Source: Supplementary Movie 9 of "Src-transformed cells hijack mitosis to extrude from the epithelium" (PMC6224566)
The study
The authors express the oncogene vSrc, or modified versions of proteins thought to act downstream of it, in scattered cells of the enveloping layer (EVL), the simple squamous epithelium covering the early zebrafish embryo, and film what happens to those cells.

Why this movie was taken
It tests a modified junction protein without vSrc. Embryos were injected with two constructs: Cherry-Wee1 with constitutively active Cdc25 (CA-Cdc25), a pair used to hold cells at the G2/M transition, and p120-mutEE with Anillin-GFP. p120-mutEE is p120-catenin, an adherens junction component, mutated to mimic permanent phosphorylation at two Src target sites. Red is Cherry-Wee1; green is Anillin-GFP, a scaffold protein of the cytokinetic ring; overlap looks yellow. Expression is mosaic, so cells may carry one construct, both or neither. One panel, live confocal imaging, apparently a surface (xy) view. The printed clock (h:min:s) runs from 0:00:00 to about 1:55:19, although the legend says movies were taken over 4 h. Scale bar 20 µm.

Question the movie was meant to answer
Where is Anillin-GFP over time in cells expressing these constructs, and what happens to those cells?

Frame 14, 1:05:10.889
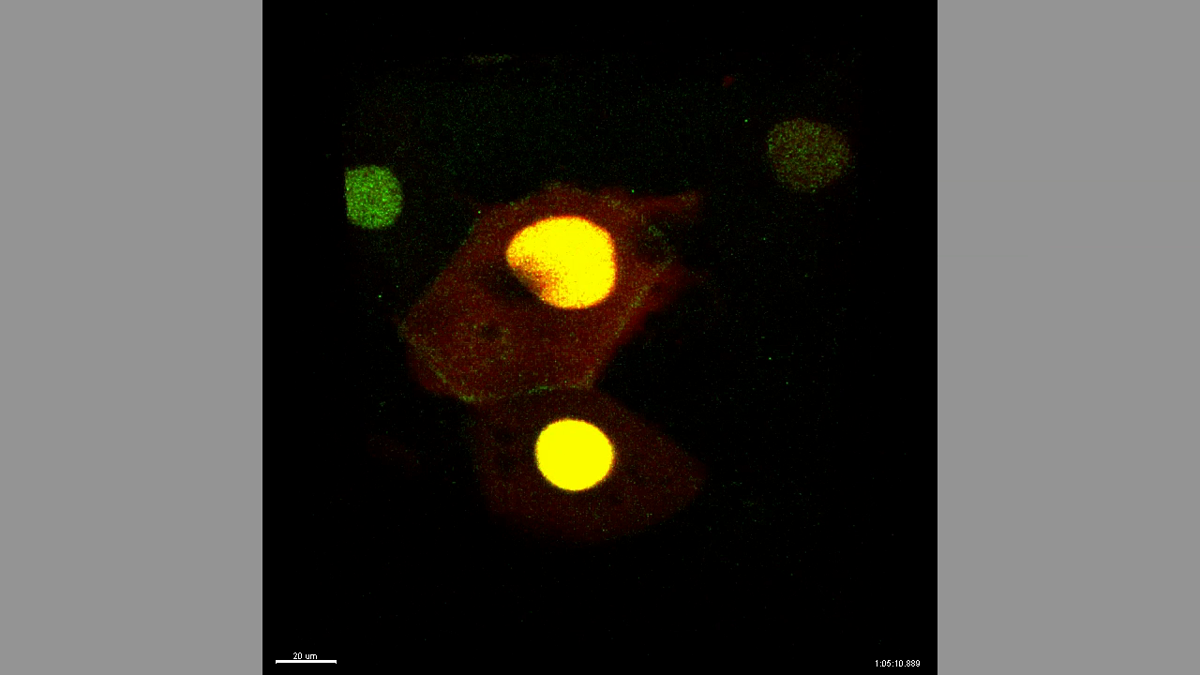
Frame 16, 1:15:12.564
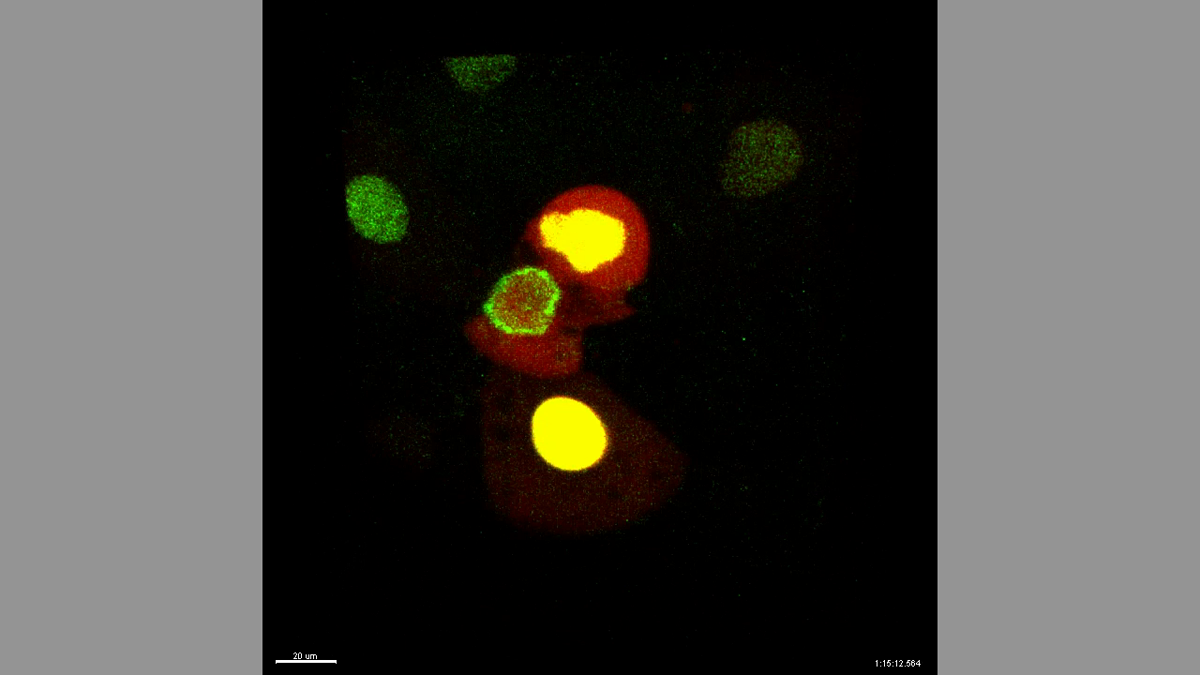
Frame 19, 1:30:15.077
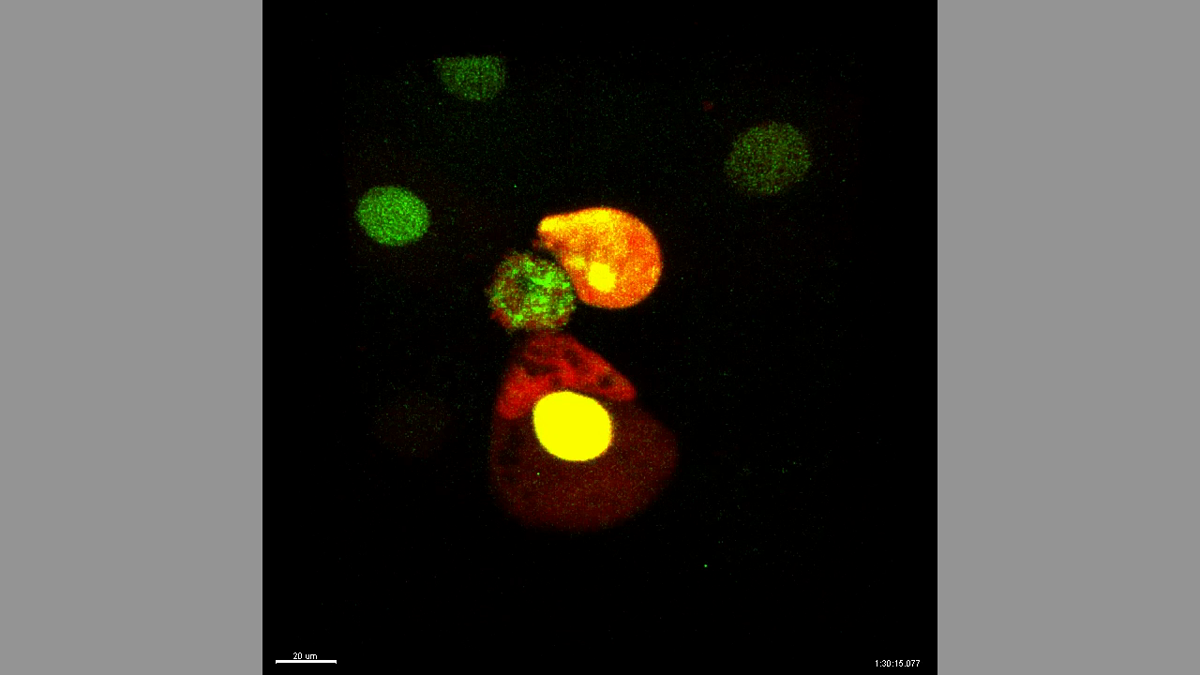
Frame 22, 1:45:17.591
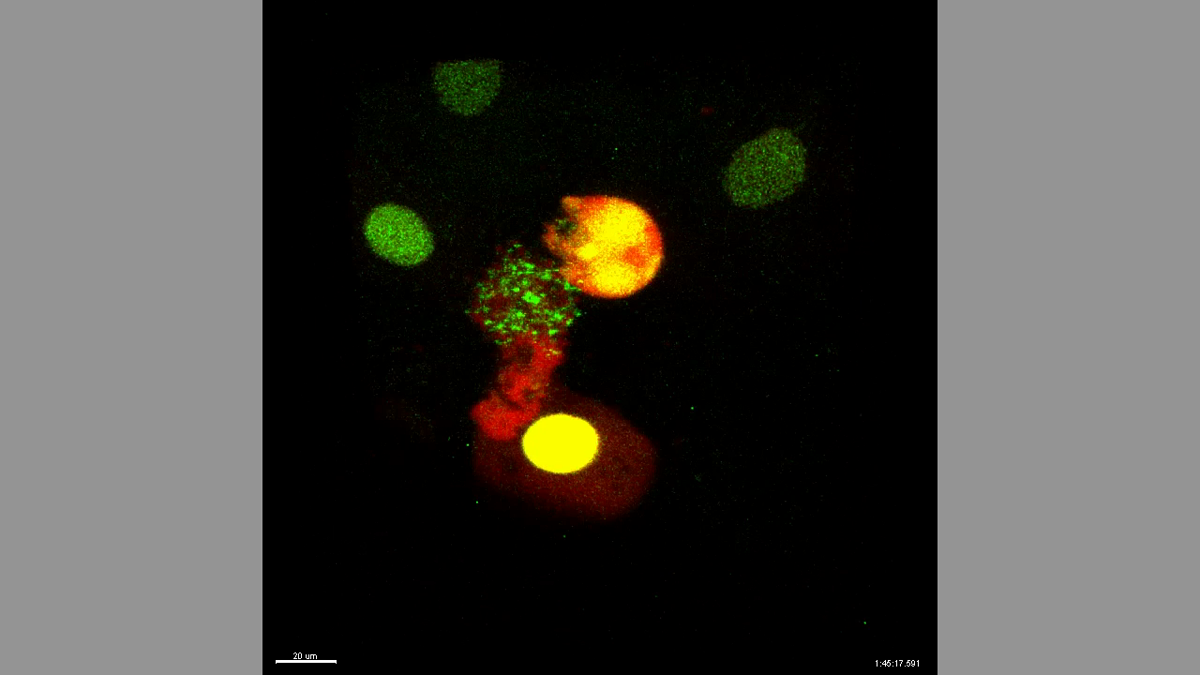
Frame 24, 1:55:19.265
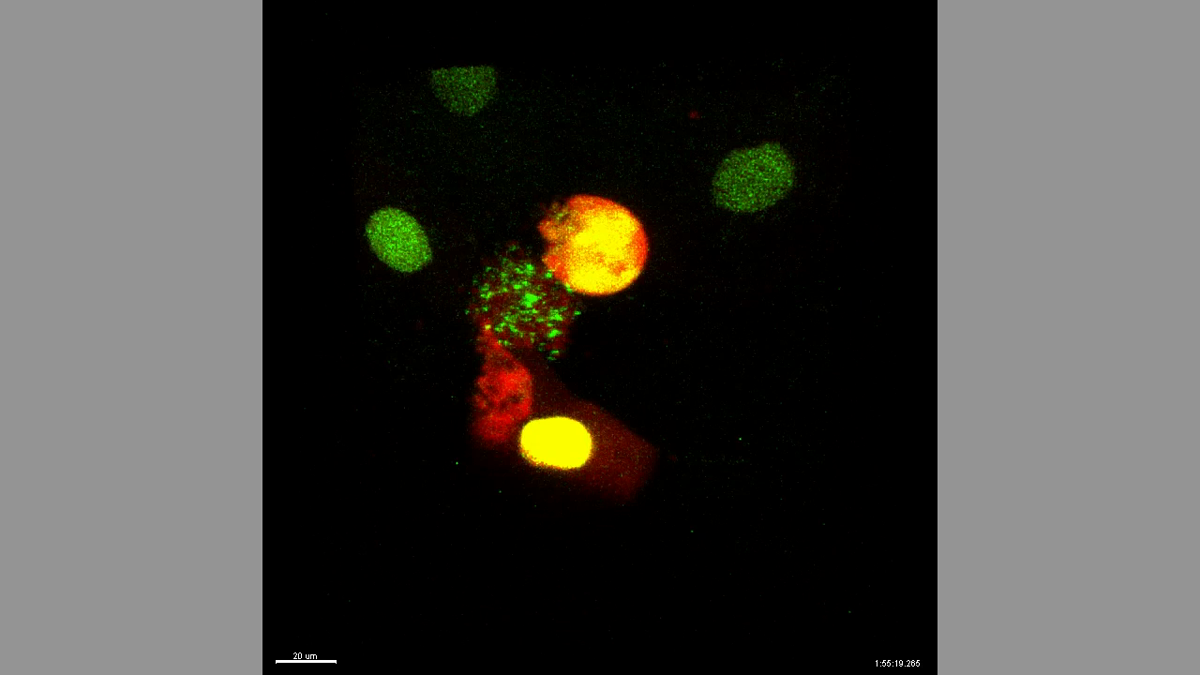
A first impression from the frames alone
Nuclear contents fill one lobe but do not reach the other, as if constriction split the cell into nucleate and enucleate parts. Seen: anillin spreads through the nuclear lobe by frame 18. The second lobe, on the other side of the ring, stays Wee1-positive and anillin-poor through frame 24, half an hour later, although both lobes touch the ring or patch. Inference: freely diffusing protein should equilibrate within minutes if the cytoplasm were continuous, so the ring may have closed the connection. Alternatively, anillin is bound or aggregated in the first lobe. The notes judged separation only by whether the parts touched; this is an independent, diffusion-based hint that cytoplasmic separation may have happened.

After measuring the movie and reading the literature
Nuclear protein fills one piece, not the other
In the one dying zebrafish skin cell filmed here, protein released from the nucleus spreads through one piece of the cell but does not measurably enter a nucleus-free piece for 35 minutes, which suggests but does not prove that the pieces were already sealed apart, and the movie does not show what sealed them.

The evidence is one cell in one movie, and the decisive tests (membrane marker in z, a tracer, FRAP, a caspase readout) cannot be run on the deposited files.

What is seen: the first reader's observation holds. Between 1:20 and 1:25 the nucleus loses its edge and Anillin-GFP spreads through the round nuclear lobe, becoming fairly even in about 15 minutes. The second lobe keeps its red Wee1 and shows no net gain of green over 35 minutes: green/red is 0.118 before and 0.085-0.110 after, near that of the neighbour's cytoplasm. At 1:15 a red bridge beside the ring joins the lobes; at 1:20 that place is background. The bulk leak follows, although cytoplasmic green in the nuclear lobe already begins to rise in the interval when the bridge goes, so the exact order is not resolved.

What is inferred: the lobes had lost effective continuity. Measurements against this are that both lobes remain joined through the anillin patch in projection at red levels of 59-89, and that the part of the second lobe nearest the patch is slightly greener late on. In Movie 10, one cell, leaked Wee1 does reach the other piece while a neck is open. That shows exchange is possible and visible, but also that a neck can slow it to tens of minutes, and it concerns another protein.

What is untested: the cause. The published side view of this same cell places the ring apically above the expelled nuclear lobe, and the last visible bridge ran beside the ring. The paper reports basal extrusion with immediate cell death in 2 cases in 5 movies. Its control without mutant p120, where extrusion is called ring-independent, also shows red anillin-poor masses beside compact green bodies. Fragmentation with nuclear breakdown is a familiar part of apoptosis. Death-driven break-up is at least as good a cause as ring closure.

Exclusion of nuclear protein repeated in 0 of 5 other movies, none of which carries this construct pair. The source prints the key time points in Fig. 7d,e and reports ring-driven splitting for vSrc cells. What is left as new is small: in this cell the nuclear anillin stays out of an enucleate piece that the phrase 'fully basal' does not mention. One-minute z-stacks with a membrane marker, with and without XIAP, would decide between ring closure and apoptotic break-up.

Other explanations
1. Separation by death-driven fragmentation, not the ring (about 35%; one cause within the best explanation, ring closure being the other). For: authors report immediate cell death; A blebs, its nucleus breaks up, B becomes patchy and divides; Supplementary Fig. 7B, extrusion without p120-mutEE called ring-independent, has red anillin-poor masses beside compact green or yellow bodies. Against: no caspase stain here; split coincides with smallest ring; S7B uses an added membrane-targeted Cherry, so its red is not directly comparable.

2. Still joined by a narrow neck or through the patch (about 20%). For: projection links and near-patch excess above; slow exchange in Movie 10. Against: no net rise in B in 35 min.

3. Continuous, but released anillin is bound in A (about 10%). For: anillin binds cortex; bright bodies persist. Against: CV falls 0.74 to 0.24 in about 15 min, so much of it moves across the lobe. No FRAP.

4. B not from this cell, or a display artefact (about 5%). Against: continuous red at frames 15-16; B is within display range; other green nuclei do not dim (108 to 132 from frame 17 to 24). Red bleed-through could account for some of B's green, which only lowers its anillin.

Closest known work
Nearest: PMC6224566 (source, opened). Same cell in Fig. 7d,e; nucleate/enucleate split and leaky nucleus already reported for vSrc cells. Left as new: for one p120-mutEE cell, that released anillin stays out of the enucleate lobe, and that the extrusion called fully basal leaves a red piece at the level of the layer.
PMC8508646 (review, opened): apoptotic cells bleb and fragment by ROCK-driven contraction while the nucleus becomes permeable and breaks up. Same kind of outcome; no EVL, p120 or content-exclusion test in the passages read.
Search abstracts only: PMC7184752 (nuclear envelope in apoptosis); PMC8034978 (failed abscission in zebrafish surface epithelium); PMC13522565 (epithelial clearance of apoptotic cells).

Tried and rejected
Fixed-disk sampling of lobes fell off the cell or on vacuoles; replaced by segmentation. The gap box is clean only at frame 17 (1.0) and nearly so at 18 (12). Connectivity with the ring disk excluded depends on hand-fitted disk size. Movie 4 segmentation merged fragment and cell until the last sampled frame; the images show the fragment on an anillin-rich neck to frame 76 and separate at 79, green 33 against 120 for the nuclear piece, but its nucleus does not empty, so it is not a leak test. Frames 25-30 discarded as repeats. Dropped from my first version: the claim that the cell was sealed before any leak began.

